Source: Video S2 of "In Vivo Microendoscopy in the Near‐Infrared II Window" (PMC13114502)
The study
The authors build a side-viewing near-infrared II microendoscope, a thin lens inserted into the rectum of living, anaesthetised mice, and use it to image the rectal wall and, through the intact wall, the lumbar lymph nodes.

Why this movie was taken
It belongs to the part on tumour drainage. BALB/c nude mice carried two subcutaneous 4T1 breast tumours, one in the abdominal region and one near the anus. Seven days after inoculation, CTTIC nanofluorophores (about 60 nm across) were injected into the tumour; filming began 15 min later. The view is a lumbar lymph node and its surroundings. There is one panel and one channel: blue to white is CTTIC fluorescence (915 nm excitation, 1100–1400 nm emission). Imaging is wide-field, without optical sectioning. Exposure 100 ms, about 10 frames per second; the printed clock runs from 0.0 to 11.5 s. Scale bar 200 µm.

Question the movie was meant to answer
Does the tracer move in and around the lumbar lymph node, and if so, where, in which direction and how fast?

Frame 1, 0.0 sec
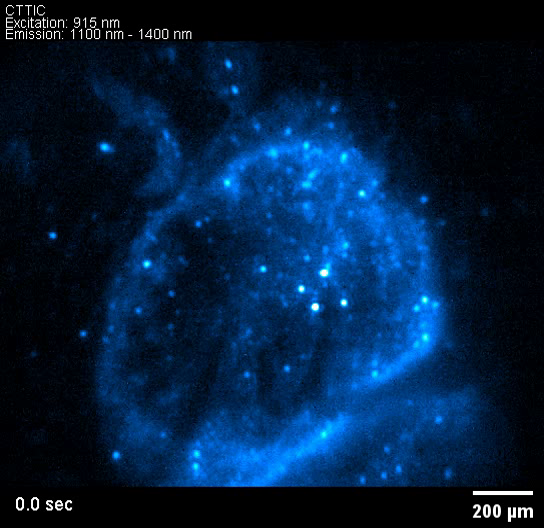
The lumbar lymph node filters lymph draining from the hindquarters, here including fluid from the injected tumour. In lymph nodes generally, afferent vessels pierce the capsule and empty into the subcapsular sinus. Lymph then runs around the cortex or through it into medullary sinuses and leaves by efferent vessels, pushed by contracting, valved collectors and by tissue movement. Particles of about 60 nm enter initial lymphatics readily but are too large for the fine conduits of the cortex, so they tend to stay in sinuses or be captured by sinus macrophages. The experiment asks whether CTTIC is still moving, and by which route.

Tracer has already arrived by the first frame. CTTIC outlines a node about 1.1 mm across, with a rim that probably marks the subcapsular sinus and a darker interior that probably marks cortex excluding the particles. One side of the node is more diffusely labelled and speckled, perhaps sinuses or macrophages there, though wide-field imaging also adds signal from the overlying capsule. The bright band along the lower margin probably belongs to the node's own sinuses, and the fainter glow beyond it may be a neighbouring node. A faint curved strand and a bulb-shaped structure outside the upper pole could be lymphatic vessels. The bright puncta, several clustered near the centre, may be tracer-laden cells or dye aggregates. One frame cannot separate trapped tracer from flowing tracer, nor inflow from outflow.

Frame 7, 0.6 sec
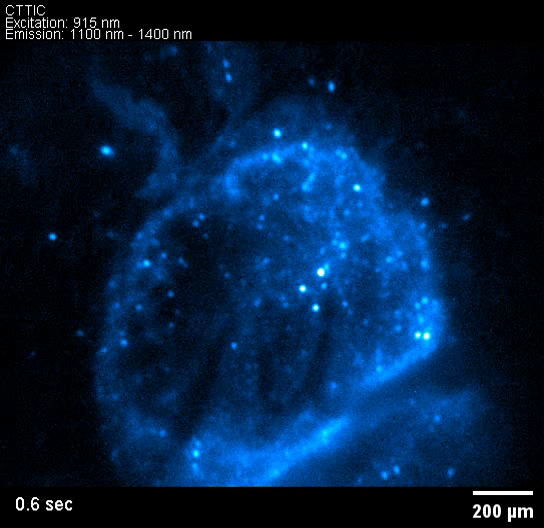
Fluid is still moving past the node 15 minutes after injection, while much of the tracer stays put. Beyond the node's upper pole, one CTTIC punctum travels steadily away from the node by about 75 µm, or roughly 120 µm/s. A second, inside the faint bulb-shaped structure nearby, moves the same way at about 75 µm/s, closing on a nearly stationary neighbour. Crawling immune cells cover only micrometres per minute, so these puncta must be carried by flow, as aggregates or tracer-laden cells. The rim and the neighbouring puncta barely shift, which argues against tissue motion.

The outward direction would fit efferent lymph, but a vessel merely crossing the node, or a small blood vessel, is not excluded. Three bright central puncta hold their positions, probably caught in sinuses or held by macrophages. Others fade within a frame or two; without optical sectioning, movement in depth cannot be told from dimming. The rim and darker interior keep their pattern, so there is no visible filling.

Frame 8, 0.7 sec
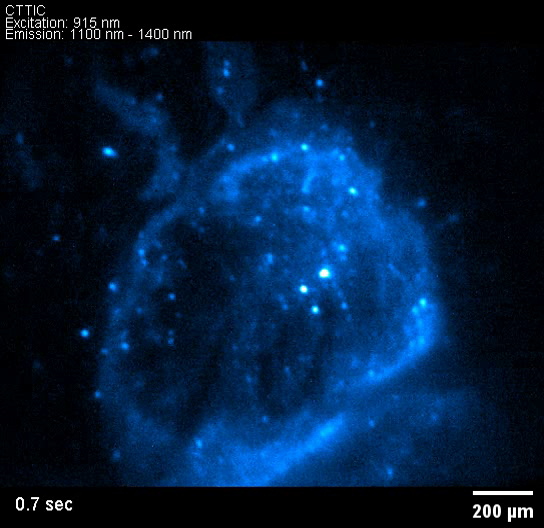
Flow in the bulb-shaped structure above the node appears to continue outward. The moving CTTIC punctum closes a further 15 µm or so on its nearly stationary neighbour, while the upper rim shifts very little. Beyond the upper pole, a bright punctum lies about 40 µm from the previous one. If it is the same particle it has sped up to roughly 400 µm/s and turned sideways, but that speed should smear it across a 100 ms exposure and it stays round, so the match is doubtful.

Around the node many puncta dim together, including the bright pair at its lateral corner, while several on opposite flanks shift about 10 µm inward. This probably reflects a small pulse- or breathing-driven movement through focus, so I would soften the earlier argument against tissue motion; rapid departure of individual particles is not excluded. The central trio persists, consistent with retention, and the rim and darker interior show no new filling.

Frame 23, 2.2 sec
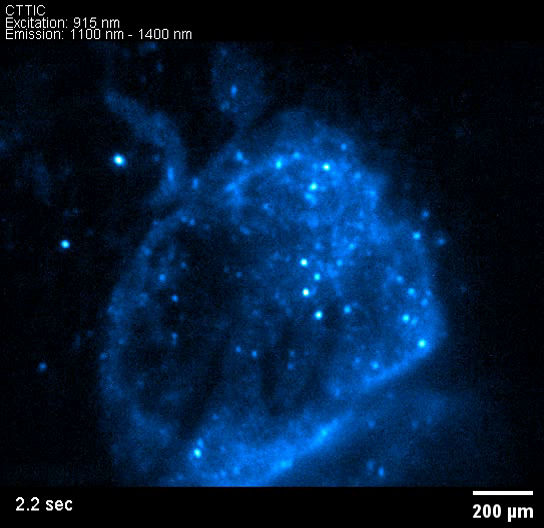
Lymph is moving within the node's margin as well as beyond it. A CTTIC punctum travels along the flank rim toward the upper pole at roughly 150 µm/s, following the rim's curve, then speeds up to some 350 µm/s and smears as it nears the base of the curved outer strand. This supports reading the rim as subcapsular sinus, though a capsular vessel overlying it would look the same. Puncta at the upper rim barely advance, so transport is uneven, perhaps because some particles adhere to sinus walls or macrophages. On the opposite flank a punctum that rested for over a second starts toward the speckled half and reaches about 160 µm/s, so such a hold can be brief.

In the bulb-shaped structure above the pole, another punctum moves outward at about 90 µm/s, matching the earlier direction there. Its narrow neck suggests a valved collecting lymphatic, but no valve is visible.

The central trio needs correcting: its brightest member resolves into two puncta that separate to about 65 µm, so not all were trapped, while the other two essentially follow the tissue drift. The darker interior still shows no clear filling.

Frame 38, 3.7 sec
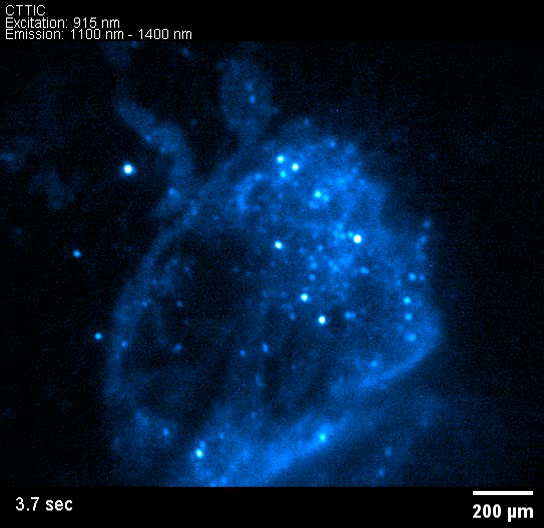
Lymph is crossing the node along several routes and leaving by two. In the curved outer strand, a bright CTTIC group sweeps from near the base to the far part within about 0.4 s, at roughly 600 µm/s, while a bright spot beside the strand stays round. This is a burst of outward flow rather than a tissue jolt, and it suggests that the strand, like the bulb, is a collector.

Another punctum passes through the narrow neck and up into the bulb, covering about 150 µm at roughly 200 µm/s. The neck therefore seems to be an open channel carrying fluid away from the node, as an efferent collector would, though still without a visible valve.

One of the two central puncta that separated earlier travels steadily toward the upper pole, about 100 µm at 70 µm/s, while two bright neighbours hardly move. It probably rides in an intranodal sinus, but a capsular vessel projected over the node remains possible. Another punctum comes in from the opposite flank at about 200 µm/s and slows below 50 µm/s in the speckled region. Wider or more tortuous sinuses there, or adhesion to macrophages, could explain the slowing. The darker interior still shows no clear filling.

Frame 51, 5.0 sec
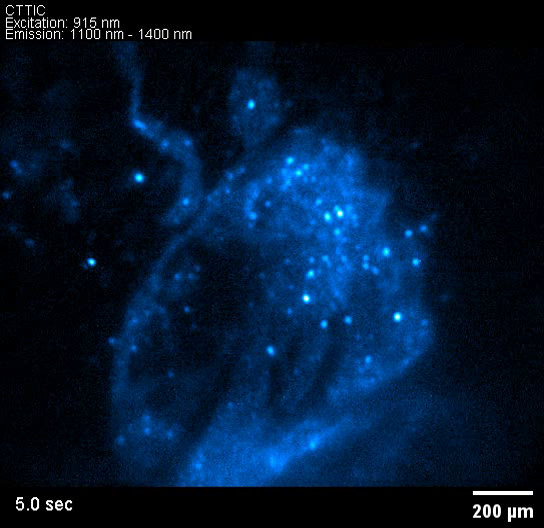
Lymph leaves by both routes beyond the upper pole, partly in bursts. In the outer strand, CTTIC sweeps from near the base to the far end between 4.5 and 5.0 s, about 330 µm at some 650 µm/s, after a smaller group travelled part of the way at 4.0–4.3 s. Nearby puncta stay round, so this is flow, not a jolt; a contracting collector or a breath pressing on the node could drive it.

The bursts can be traced toward the node. Around 4.1 s a punctum in the hooked channel near the pole smears into a curved streak and then runs toward the strand's base at roughly 450 µm/s. It may be the particle that next appears there and leaves. The hooked channel is thus more likely a sinus feeding the strand than a blood capillary, though projection could mislead.

At the same time one punctum, probably from the node's margin, enters the narrow neck and climbs well up into the bulb, dropping from roughly 220 to 140 µm/s. Such slowing where the channel widens is what continuity of flow predicts.

One central punctum stays put, consistent with retention. Both flanks draw inward by about 20–45 µm, probably from breathing or gut movement. The darker interior still does not fill.

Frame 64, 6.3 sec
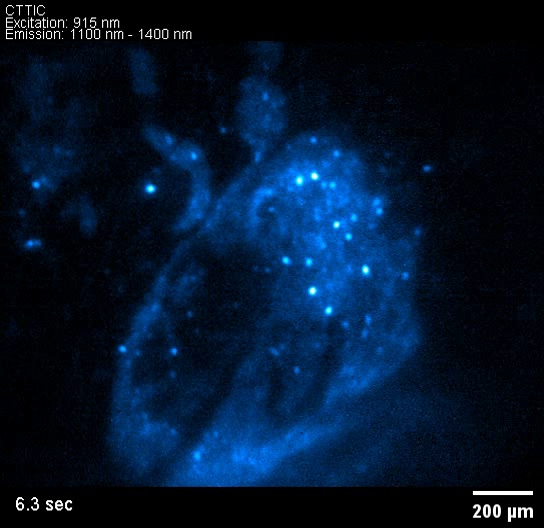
Lymph in the node's speckled half is streaming toward the upper pole. Two neighbouring CTTIC puncta travel that way in file, each covering about 150 µm at roughly 115 µm/s and staying about 50 µm apart, so a shared current probably carries them. A third, which had rested near the lateral corner, leaves the flank for the centre and pole at about 140 µm/s, somewhat less after allowing for the flank's continued inward drift. Converging paths would fit medullary sinuses draining to an efferent outlet; mouse nodes are bipolar, with medulla on the efferent side (PMC9251010). Nearby central puncta advance only about 30–45 µm, mostly within tissue drift.

Both outlets still carry tracer. In the bulb, a second punctum follows the first outward at about 100 µm/s, and in the outer strand one punctum climbs about 150 µm from near the base at some 120 µm/s, far slower than the earlier bursts. A fainter segment beyond the bulb's far constriction suggests a chain of lymphangions; valves remain unseen. The strand loses signal at its outer narrow link, through emptying, constriction or defocus. The darker interior still does not fill.

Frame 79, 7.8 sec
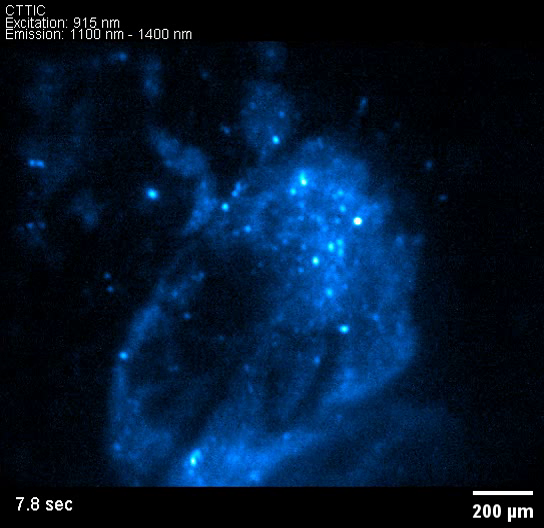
Lymph is again followed out of the node. A CTTIC punctum just inside the upper margin passes through the narrow neck into the base of the bulb, about 150 µm in 0.6 s at roughly 200–300 µm/s, then slows to about 50–100 µm/s. This fits an efferent outlet opening into a wider collector, though a vessel overlying the node could give the same path. In the outer strand, the climbing punctum slows to about 45–85 µm/s below a narrowing, perhaps where the channel constricts or where it rides close to the wall.

In the speckled half, the punctum that left the lateral corner travels about 165 µm further toward the pole, slowing from roughly 140 to 100 µm/s before nearly halting. A nearby deeper-lying punctum only follows tissue drift, consistent with retention beside moving lymph.

The flanks draw in by about 20–30 µm and then relax, probably with breathing or gut movement. Midway, puncta inside and outside the node smear in the same direction, marking a tissue jolt, unlike the earlier bursts in the outer strand, when neighbours stayed round. The darker interior still does not fill.

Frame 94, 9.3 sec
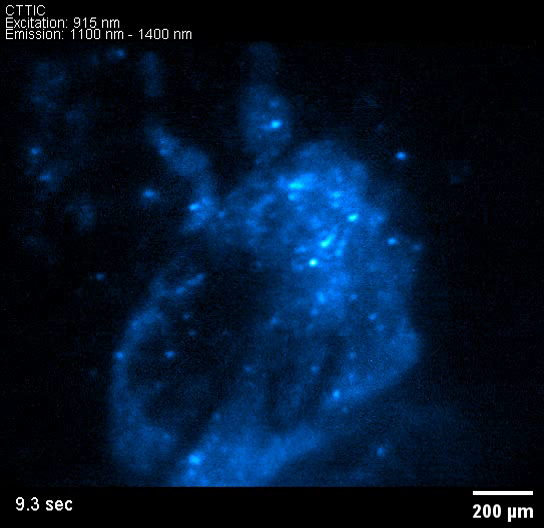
Flow eases over this interval, and halted tracer dominates the node. Hardly any puncta in the speckled half now exceed 60 µm/s, where many did before. The CTTIC punctum followed into the bulb nearly pauses, then advances only about 50 µm in 1.5 s, roughly 35 µm/s and slower than before. A quiet phase of collector pumping would explain both, though a wide lumen or a position near the wall could also slow one punctum.

In the speckled half, at least four bright puncta keep their spacing and shift only about 10–25 µm with the tissue, as does one on the flank rim. One of the four is the punctum that came from the lateral corner and halted in the previous interval, so being still does not mean it was always trapped. Adhesion, macrophage capture or still lymph would all look alike.

Outflow does not stop altogether. At the margin beside the outer strand, one of a pair of puncta appears to cross about 100 µm in 0.3 s and come to rest in the strand's base, leaving its partner behind; a fainter punctum already there keeps the match uncertain. Puncta inside and outside smear together at times, marking tissue jolts rather than flow. The darker interior still does not fill.

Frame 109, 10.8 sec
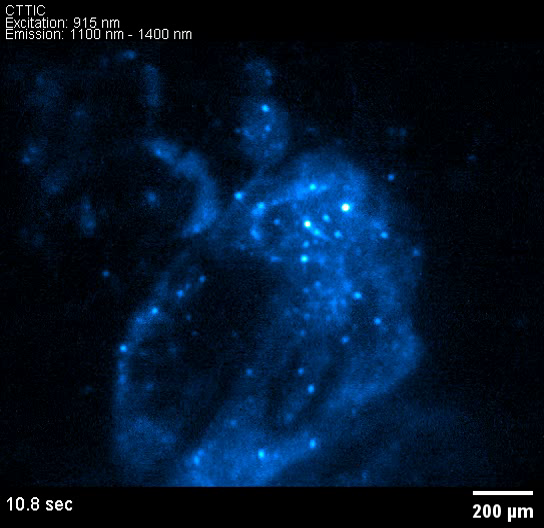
Lymph still leaves the node by the outer strand. The CTTIC punctum that had come to rest at the strand's base climbs outward for about 1 s, covering roughly 95 µm while nearby tissue drifts slightly the other way. It then blends into the strand's glow. It follows the same course as the earlier bursts but far more slowly, so the easing I described did not stop this outlet. In the bulb, the leading punctum advances only about 60 µm in 1.5 s, but the bulb itself shifts back toward the node, so movement within the lumen is somewhat faster.

One central punctum I grouped with retained tracer also creeps poleward, its gap from a neighbour widening from about 80 to 115 µm. The neighbour mostly follows tissue drift. Weak adhesion or a slow sinus would fit. Near the pole, a thin channel curves around a darker patch, either a sinus bordering a cellular cord or a capillary. The large dark interior still does not fill.

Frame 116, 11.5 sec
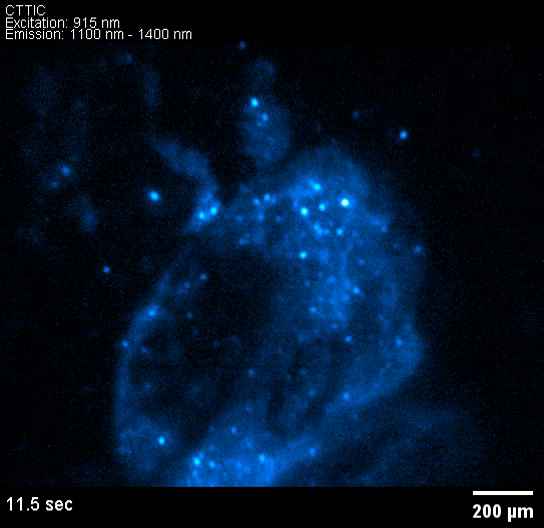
Lymph continues to feed the outer strand. Two bright CTTIC puncta now lie in its base, where there was at most a faint one at 10.8 s, while one at the node's margin about 100 µm away has gone. If one came from there, it averaged roughly 140 µm/s. Tissue smears sideways and then lengthwise in between, so the path is unproven and refocusing could contribute.

The central creeping punctum keeps heading poleward, its gap from the same neighbour widening from about 115 to 145 µm. It therefore moves at roughly 40 µm/s within a slow sinus or along a sticky wall, while that neighbour shows only tissue drift. In the bulb, the leading punctum advances about 40 µm, partly with the tissue.

Overall, the movie shows tracer passing along the margin and through the speckled half and leaving beyond the upper pole by two routes, the bulb and the outer strand. It moves mostly at tens to a few hundred µm/s with faster bursts in the strand, and single puncta stop and start. The dark interior never visibly fills, consistent with cortex excluding the particles.

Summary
The lumbar node receives lymph from the hindquarters, passes it through sinuses around and within it, and releases it into collectors. CTTIC had already reached the node at 0.0 s, outlining a rim (probably subcapsular sinus) and a speckled half (probably medullary sinuses), while a dark interior, probably cortex, never visibly filled. From 0.6 s, puncta moved outward beyond the upper pole. Around 1–2 s one followed the flank rim poleward and sped up near the base of the outer strand. From then until 7.8 s, puncta crossed the speckled half toward the pole, most clearly as a stream around 6.3 s at about 115 µm/s. Tracer left by two routes: through a narrow neck into a bulb (3, 4.2 and 7.5 s), slowing where it widened, and along the outer strand, in bursts near 600 µm/s (2.2–2.6 and 4.5–5.0 s) and more slowly at 5–6.3 and 9.3–10.3 s. Movement eased at 7.8–9.3 s. Some puncta only followed tissue drift; others stopped and started. The node also shifted and deformed, probably through breathing or gut movement.

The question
The movie largely answers the question. Tracer clearly moves in and around the node: individual puncta outrun or oppose their neighbours, so tissue motion cannot explain all of it. Direction is consistent: between 0.7 and 7.8 s, 87 of 89 tracks faster than 60 µm/s in the speckled half ran poleward. Flow then continues outward through the neck and bulb and through the outer strand, with no clear return. Most speeds are about 35–300 µm/s, with strand bursts near 600 µm/s while nearby puncta stay round. Vessel identity, inflow route and depth remain unproven. Projection, drift and 100 ms exposures limit speeds, and without a tumour-free control the flow cannot be called tumour-specific.

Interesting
The outer strand carries fast bursts between slower passages, and tracer also rushes through the neck during one of them, at about 4.2 s. A narrow link at its far end is lit as a burst passes at 5.0 s and shows a gap at 9.3 and 11.5 s. Bursts are well supported; lymphangion contraction, a valve or breathing as their cause is a guess, and defocus could make the gap. Longer recordings of vessel diameter in Prox1-reporter mice, with respiration logged and before and after a nitric oxide donor, would test it.

Puncta in the speckled half stop and start: one rests near the lateral corner until about 4 s, runs poleward at 100–160 µm/s, then halts from about 7.6 s. Such arrest could be reversible adhesion or hold-up in tortuous sinuses; macrophage capture may apply to those that never move. Stop-and-go is fairly certain, its cause a guess. CD169 and LYVE-1 staining afterwards, or macrophage depletion, would test it.

Between 0.0 and 9.3 s the node narrows from about 1.1 to 1.0 mm, and its upper pole moves well over 100 µm toward a nearly fixed lower margin. Compression might help expel lymph. Deformation is moderately certain, although tilt or refocusing could contribute; its effect on flow is unknown. Synchronised respiration and gut recordings, or gently applied rectal pressure, would test the link.

